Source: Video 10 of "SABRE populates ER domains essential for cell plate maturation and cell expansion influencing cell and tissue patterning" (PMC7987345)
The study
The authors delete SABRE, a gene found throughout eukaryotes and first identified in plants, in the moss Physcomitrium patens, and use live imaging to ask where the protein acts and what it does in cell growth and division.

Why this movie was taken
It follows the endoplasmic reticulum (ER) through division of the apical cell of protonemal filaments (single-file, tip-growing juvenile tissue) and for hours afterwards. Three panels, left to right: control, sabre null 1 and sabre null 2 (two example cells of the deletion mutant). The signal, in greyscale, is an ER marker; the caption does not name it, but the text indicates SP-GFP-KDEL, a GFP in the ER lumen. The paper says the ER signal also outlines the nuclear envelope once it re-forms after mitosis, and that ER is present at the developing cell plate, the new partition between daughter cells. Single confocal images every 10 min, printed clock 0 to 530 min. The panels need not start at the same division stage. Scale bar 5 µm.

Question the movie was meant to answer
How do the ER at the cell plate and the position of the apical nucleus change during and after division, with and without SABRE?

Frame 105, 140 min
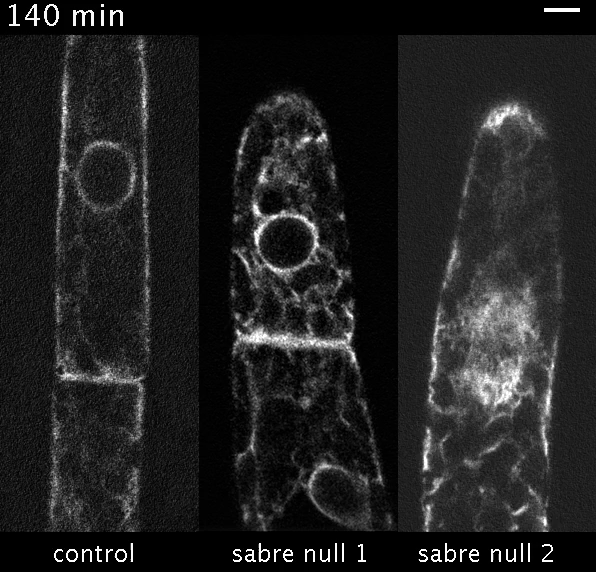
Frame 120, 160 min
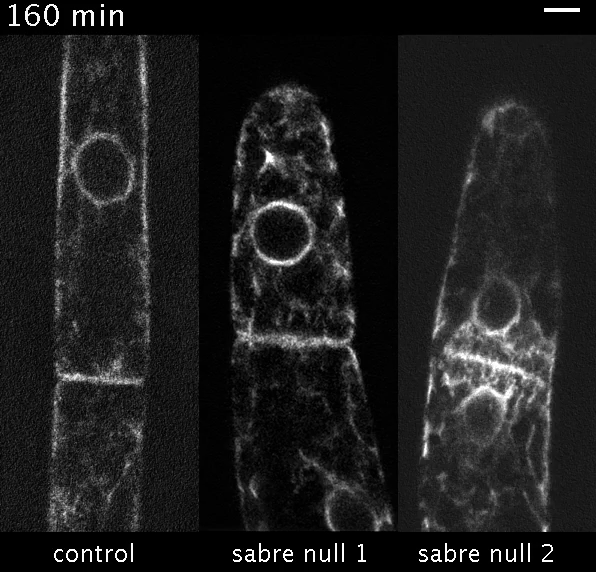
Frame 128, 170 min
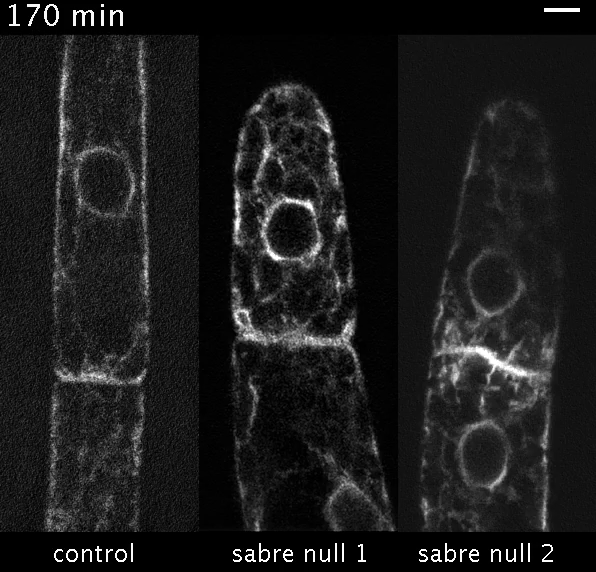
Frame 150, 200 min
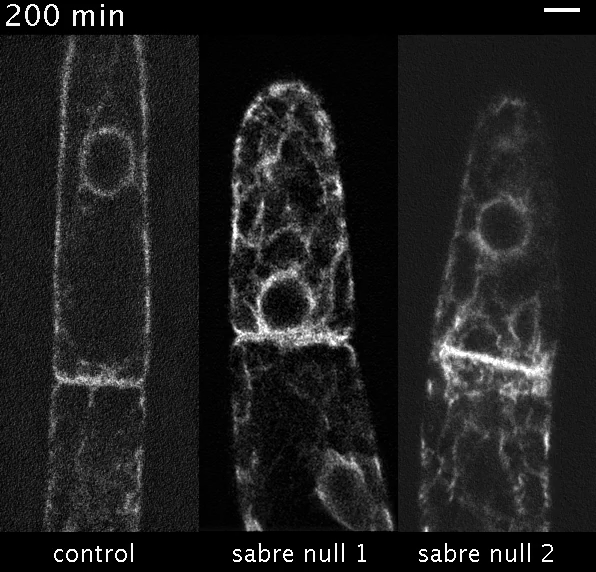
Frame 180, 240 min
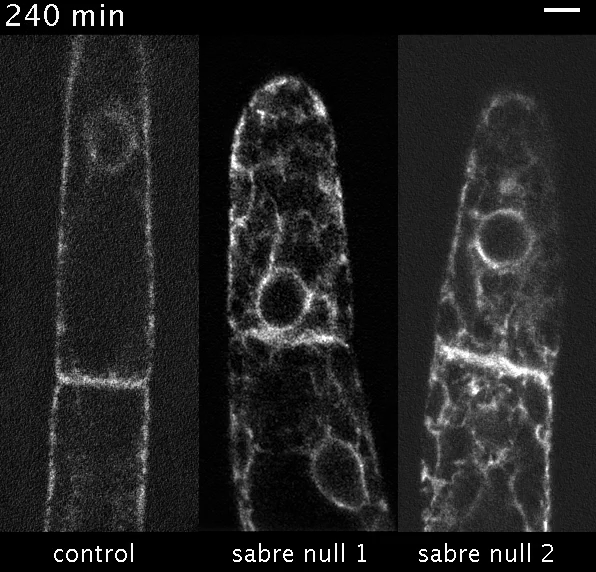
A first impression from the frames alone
A compact ER focus appears ahead of the nucleus shortly before each mutant nucleus retreats. Seen: null 1 shows bright, dense ER streaks and a compact focus between nucleus and tip at about 140-160 min, and its nucleus reverses at 170-200 min. Null 2 shows a compact focus at 210 min and dense ER just ahead of the nucleus at 240-250 min, and its nucleus retreats from 250 min. The foci are much less evident afterwards. The notes mention the null 2 focus but not the shared order. Inference: the ER or cytoskeleton linking nucleus to tip may collapse into a clump, removing forward anchorage, so the aggregate would be an early sign of failure. With two cells and mobile ER, the order could be coincidence.

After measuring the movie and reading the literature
ER clumps ahead of retreating mutant moss nuclei
In two of two moss cells lacking SABRE, a short-lived clump of endoplasmic reticulum appears tipward of the nucleus within 30 minutes before its main backward slide, but most such clumps precede no slide and one of the three slides had no clump, so it cannot be called a warning sign.

What cannot be shown comes first. The claim that an ER clump warns of nuclear retreat needs many retreats; this movie has two mutant cells with one main retreat each, no control tip in view and no cytoskeleton channel. Of three retreats of 2 µm or more, two had a clump in the preceding 30 min. Of ten high-scoring images after mitosis, four were followed by retreat within 30 min, against baselines of 8 of 48 and 5 of 35; circular-shift p is 0.04-0.40 across score versions.

When a moss tip cell divides, the front nucleus runs towards the tip, slips back a little, then follows the growing tip. Without SABRE the slip is exaggerated. The first reader saw a compact ER clump ahead of each mutant nucleus shortly before this.

The clumps are real. In null 1 a streak at 150 min becomes a star-shaped focus at 160; in null 2 a round focus appears at 210, and at 250 a streak touches the nucleus. Null 1's 160 ranks first or second after mitosis at nine region settings, as does null 2's 250; 210 ranks second or third.

The order is less clean. Null 1's nucleus slipped from 17.5 to 13.6 µm from the plate by 140 min, before its focus and with ordinary scores. It recovered, then fell to 4.7 µm by 200. The paper's figure labels that whole stretch forward phase. In null 2 the 210 focus vanished while the nucleus stayed; at 250 the nucleus had just moved 1.7 µm forward as the streak touched it, then retreated. Blobs at 370-450 and 490 min preceded no retreat.

Score does correlate with later displacement (rho about 0.4, p 0.02-0.06), also with position allowed for, but the correlation weakens to 0.14-0.31 without the main event and is 0.21-0.45 across region settings.

Video 8's single mutant keeps a large tip aggregate throughout while its nucleus advances, drifts back slightly and drops at the end, so in that cell a clump ahead of the nucleus did not promptly trigger retreat. Video 9 ends too early.

The paper reports ER aggregates, reports exaggerated retreat in all 31 cells, and suggests altered ER function underlies it. It prints these clumps unmarked. Only the order is left as new.

My reading, an inference, is that these are the known aggregates, coinciding with a retreat that mutant cells make anyway. Anchorage collapse is untested, not refuted. The next test is blind scoring of clumps and reversals in many ER-marked z-stacks.

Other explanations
1. ER linking nucleus to tip collapses into a clump and removes forward anchorage (first reader). For: 2 of 2 main retreats follow a focus; null 2's 250 min streak is continuous with the nuclear envelope. Against: 1 of 3 retreats had no focus; 6 of 10 high-scoring images preceded no retreat; null 2's nucleus moved forward as the streak touched it; no forward strand is seen to break; the paper finds actin and microtubule tip foci unaltered in the mutant. About 7%.
2. Focus and retreat both follow one upstream event, such as cytoskeletal reorganisation ending the forward phase. For: axial position of the 150, 210 and 250 min foci. Against: no cytoskeleton channel; no clear focus in the part of the control in view, though its tip is out of frame. About 13%.
3. Focal-plane or display effect: a single plane crossing a strand or vacuole or chloroplast border, or ratio inflation when signal is dim (null 2, 160-230 min). For: one- or two-image lifetime, no z-stack. Against: clear shapes by eye; null 1's 160 also has the highest raw contrast of the listed peaks (87). About 5%.

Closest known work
Nearest: PMC7987345 (opened; source). Same: same cells, ER aggregates, retreat, and a general ER-nucleus link. Differs: draws no order between them. What is left as new is only that order, in 2 cells.
PMC9120458 (opened): in migrating fibroblasts ER accumulates around the nucleus during rearward nuclear movement, dependent on Climp-63, which the movement needs. Same: ER remodelling coupled to backward nuclear movement. Differs: animal cell, perinuclear ER shielding actin, not a discrete clump ahead.
PMC3476433 (opened): moss organelle distribution; nothing relevant in the passages read.
Not read: Yamada and Goshima 2018, Leong et al. 2020, Chang et al. 2020, known only as cited by the source; my searches did not return them.

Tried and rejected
A first tracking run returned nothing; the rerun mis-tracked several images, corrected by eye. Uncapped scores are dominated by null 2's apical ER before division. Raw scores give similar or weaker correlations (rho 0.01-0.43). Event-count test inconclusive. Control tracking fails after about 200 min as its nucleus leaves focus, so it was judged by eye only. The tracked 190 min drop in video 8 rests on one image, agreed by eye.

